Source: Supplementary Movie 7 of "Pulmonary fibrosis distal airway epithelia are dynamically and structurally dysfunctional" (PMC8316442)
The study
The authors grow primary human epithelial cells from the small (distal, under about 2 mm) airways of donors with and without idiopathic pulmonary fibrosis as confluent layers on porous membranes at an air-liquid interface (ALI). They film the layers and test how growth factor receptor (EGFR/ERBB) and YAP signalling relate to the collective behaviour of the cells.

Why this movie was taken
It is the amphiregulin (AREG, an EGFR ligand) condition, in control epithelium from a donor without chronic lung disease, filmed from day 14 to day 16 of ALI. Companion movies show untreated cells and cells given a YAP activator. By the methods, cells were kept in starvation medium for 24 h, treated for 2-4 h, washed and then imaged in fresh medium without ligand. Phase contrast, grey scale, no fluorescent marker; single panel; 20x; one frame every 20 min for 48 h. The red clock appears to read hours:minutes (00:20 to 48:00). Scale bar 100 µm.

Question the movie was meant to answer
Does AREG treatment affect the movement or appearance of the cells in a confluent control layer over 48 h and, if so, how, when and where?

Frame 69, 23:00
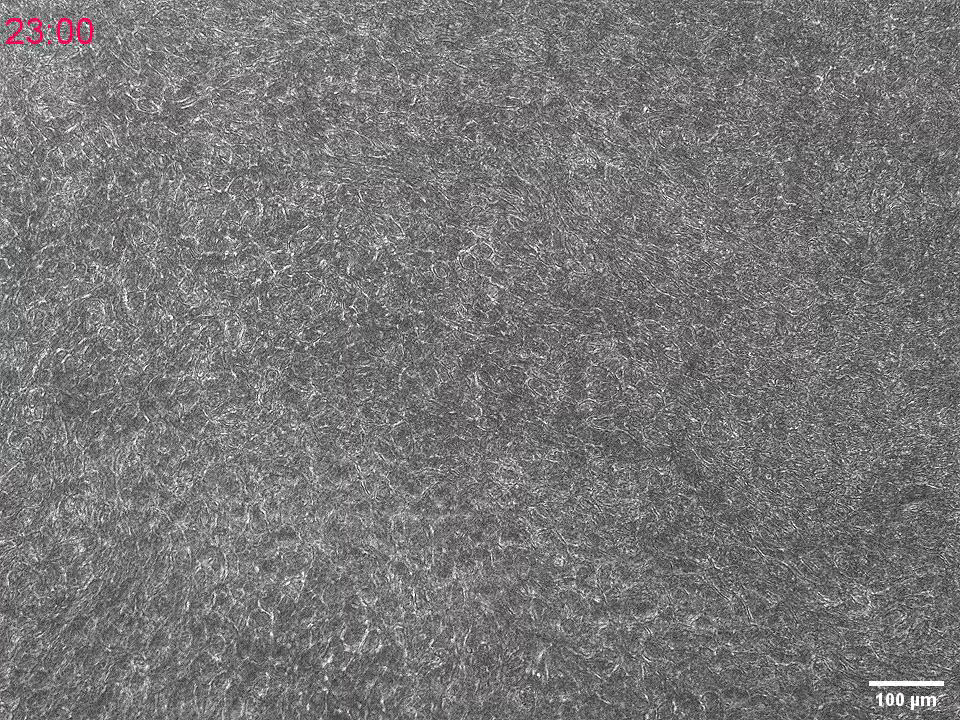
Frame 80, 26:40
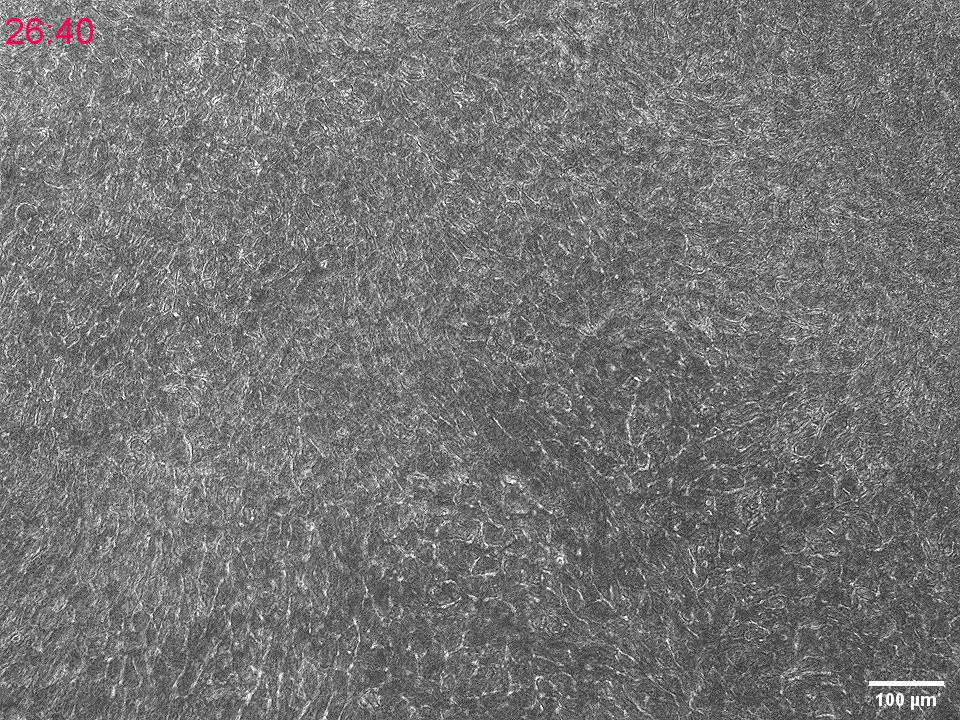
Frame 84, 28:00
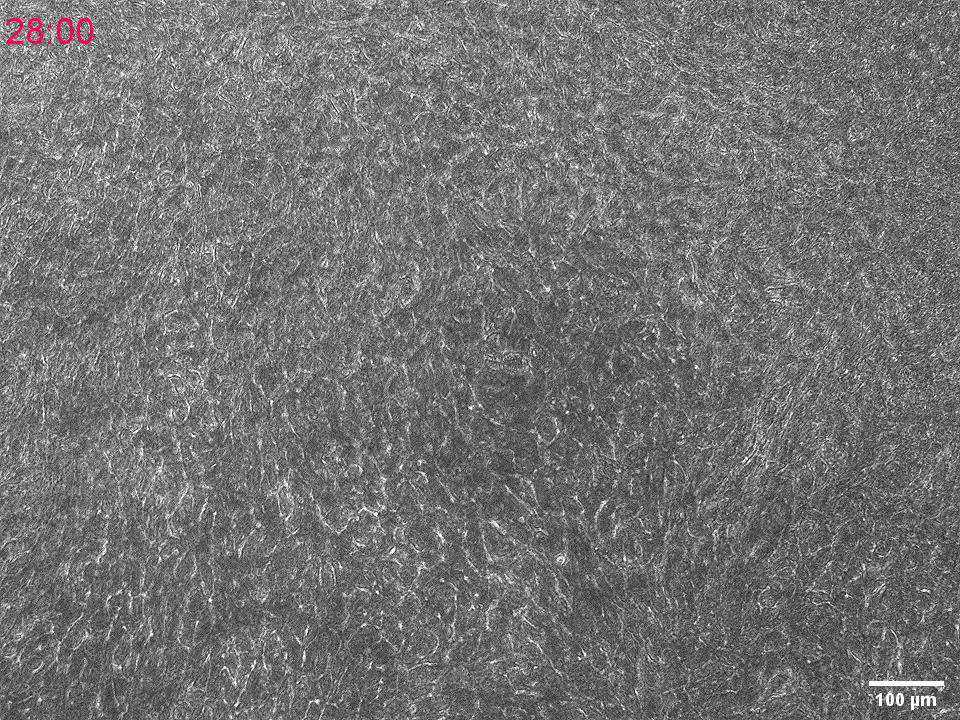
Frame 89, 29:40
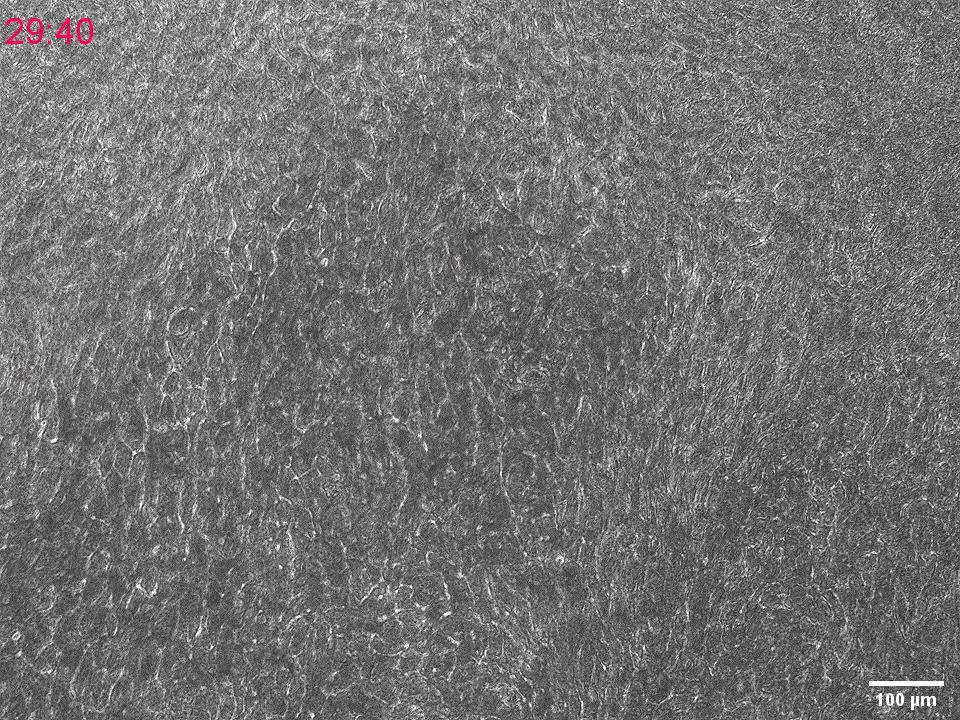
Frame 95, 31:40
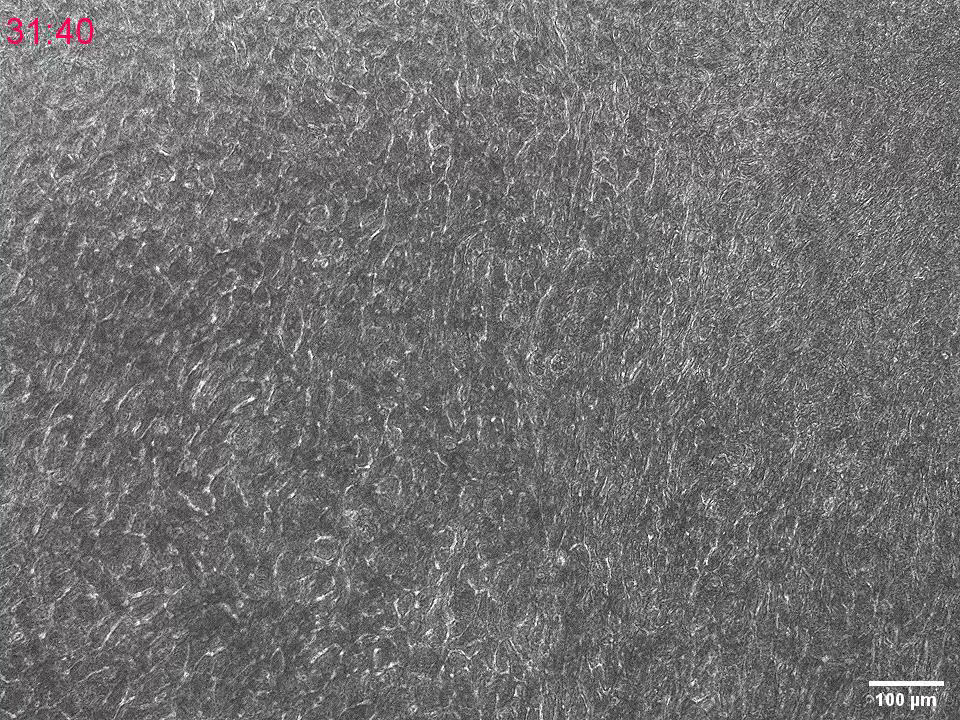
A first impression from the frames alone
A front of darker tissue with longer, wider-spaced borders crosses the sheet faster than the cells and partly against their motion. Seen: at 24:40 the zone of long borders lies at the lower right edge. By 26:40 it reaches right of centre at mid-height, by 29:40 the upper centre and by 31:20-31:40 the left. By eye against the scale bar, the leading edge climbs some 300-400 µm in about two hours early on, while cells there move at about 35-60 µm/h, and those beneath it run left and down. The front is therefore not a carried population. Established: ERK activation waves in other epithelia travel at the order of µm per minute, against the direction of cell migration, and are coupled to cell stretch and spreading. Inference: after an EGFR ligand this could be a wave of cell flattening or spreading, mechanical or ERK-linked, that arrives as the common heading breaks up. The notes favoured focus or height, and a tilting focal plane or sagging membrane remains a serious alternative.

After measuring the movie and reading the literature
Stretch band outruns cells in airway sheet
In one film of a moving sheet of human airway cells, a band of darker, stretched tissue crosses the field about three to five times faster than the cells move, because the cells ahead of it and behind it are moving apart.

The first reader's observation stands for one event in one movie. Between about 23 and 32 h a band of darker tissue with longer, sparser borders enters at the lower right and crosses to the upper left. Its front advances at 118-160 um/h by the scale bar while the tissue there moves at 33-38 um/h, and where it darkens most quickly most tissue moves against it. It is not a carried group of cells.

The flow shows why. Ahead of the band the tissue still goes up and left; behind it the tissue has turned. Between them the layer is pulled apart, by 20-50% in area over four hours in the median and up to about twofold locally, and then drawn together. Parcels darken and coarsen as they stretch, far more closely than in time-shifted fields, though a mirrored texture field retains part of the correlation. This link holds in all three moving movies examined. Bright border marks also become sparser, but less than the stretch predicts. A focal tilt alone could not move cells apart. Actual thinning was not seen.

Whether it deserves the word wave is less certain. Random flow with the same correlation lengths produces fronts of similar or higher speed; only the orderliness of this one is unusual (p = 0.024, one event). The YAP-activated movie is borderline (p = 0.067), and untreated IPF cells fail (p = 0.69). Three of the five dilations fitted show no heading reversal. Stretch does not require added AREG, since it is as strong in those two movies. The still movies, including both inhibitor conditions, show none, but a layer that does not move cannot stretch, so they say nothing about EGFR or ERK as carrier. Mechanism is untested. Absolute speeds may be 1.8 times too high because the scale bar and the stated pixel size disagree, and the paper's own speeds favour the smaller scale.

In what I opened, the source paper plots speed, shape and barrier function, not divergence or fronts. Waves of velocity and density running against cell motion are known in MDCK strips, and AREG-driven flocking in bronchial ALI layers with density fluctuations in HaCaT is known. What is left is a large stretch band in a primary airway layer without an edge in view. More fields, larger areas, z-stacks and an ERK reporter would decide between a relayed wave and a chance pattern of turning flow.

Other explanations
1) Chance sequence in random collective flow, with heading rotating at different times in different places and no relay: for, the surrogate speeds and failure in SM8; against, SM7 R2 p 0.024. 0.35-0.4, the main rival. 2) Focal tilt or sagging membrane alone: for, no z data, and contrast may be partly affected; against, it cannot produce reversal, convergence and a locally near-doubled projected area. 0.05. 3) Carried dark population: against, ratio 3.3-4.9 and tissue mostly moving against the front. 0.02. 4) ERK/EGFR relay: for, 1.1-2.7 um/min is of the order recalled by the first reader and EGFR inhibition stops motion; against/uninformative, no reporter, and loss of motion removes any wave whatever its cause. Untestable here; 0.2. 5) AREG-specific dilation: stretching of equal size occurs in SM6 and SM8 without added AREG, 0.05; whether an orderly front is AREG-specific cannot be told with n = 1. 6) Source outside the field, or sliding of layers out of view: not testable.

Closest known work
Nearest for the wave: PMC5990758 (opened). MDCK strips with a free edge carry velocity and density waves moving opposite to the cells, modelled by strain-polarity coupling. Same: front against cell motion, density tied to velocity. Differs: repeated waves, density variation 1-2%, free edge; here one clear event, no edge in view, larger stretch. It cites Serra-Picamal waves and rotation reversals in confined discs. Nearest for the system: PMC12866692 (opened). AREG or EGF causes flocking in primary bronchial ALI layers; EGF-treated HaCaT show local density fluctuations and density kymographs. Differs: in the passages read no travelling dilation front, and the density data are HaCaT. PMC6131553 (opened): EGFR-dependent coordinated migration in unwounded keratinocyte sheets; no dilation wave in passages read. PMC8548211 (opened): ERK waves in MDCK, induced by stretch from leader cells; different geometry. PMC7542457 and PMC4109844 not opened (abstract listing). Left as new: a measured stretch band, with its appearance, in a primary airway ALI layer with no edge in view.

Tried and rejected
AGAINST MY READING: surrogate fields produce comparable or faster fronts; SM6 p 0.067, SM8 p 0.69. Heading reversal is not general: in the second SM6 pulse tissue moves with the front throughout (27, 28, 21 um/h), as in SM8 (28, 29, 40) and the second SM7 dilation (10, 16, 18); only SM7 first and SM6 first reverse. Trailing SM7 contraction (R2 0.02), second SM7 dilation (-0.12), SM6 contraction (-0.02) are not plane fronts; SM8 contraction R2 0.50. Space-time correlation: SM7 frames 49-96 gives a travelling pattern (-128,-43) and (-149,-64) um/h, r 0.91 and 0.82, but SM6 frames 49-143 and several SM8 segments peak near zero shift. Flipped texture still correlates up to 0.54. Mark density falls less than measured area predicts, slope -0.34 and -0.11. Acceleration vs texture gradient weak (0.32, 0.47), velocity nearly none (0.23, 0.08). REJECTED: carried population, PIV bias, AREG-specific stretch, regular periodicity, similar speeds across movies as evidence of a common wave (the surrogate range includes them). A check stopped early and was rerun in parts (26-28). Supplement word searches 22-23 failed.

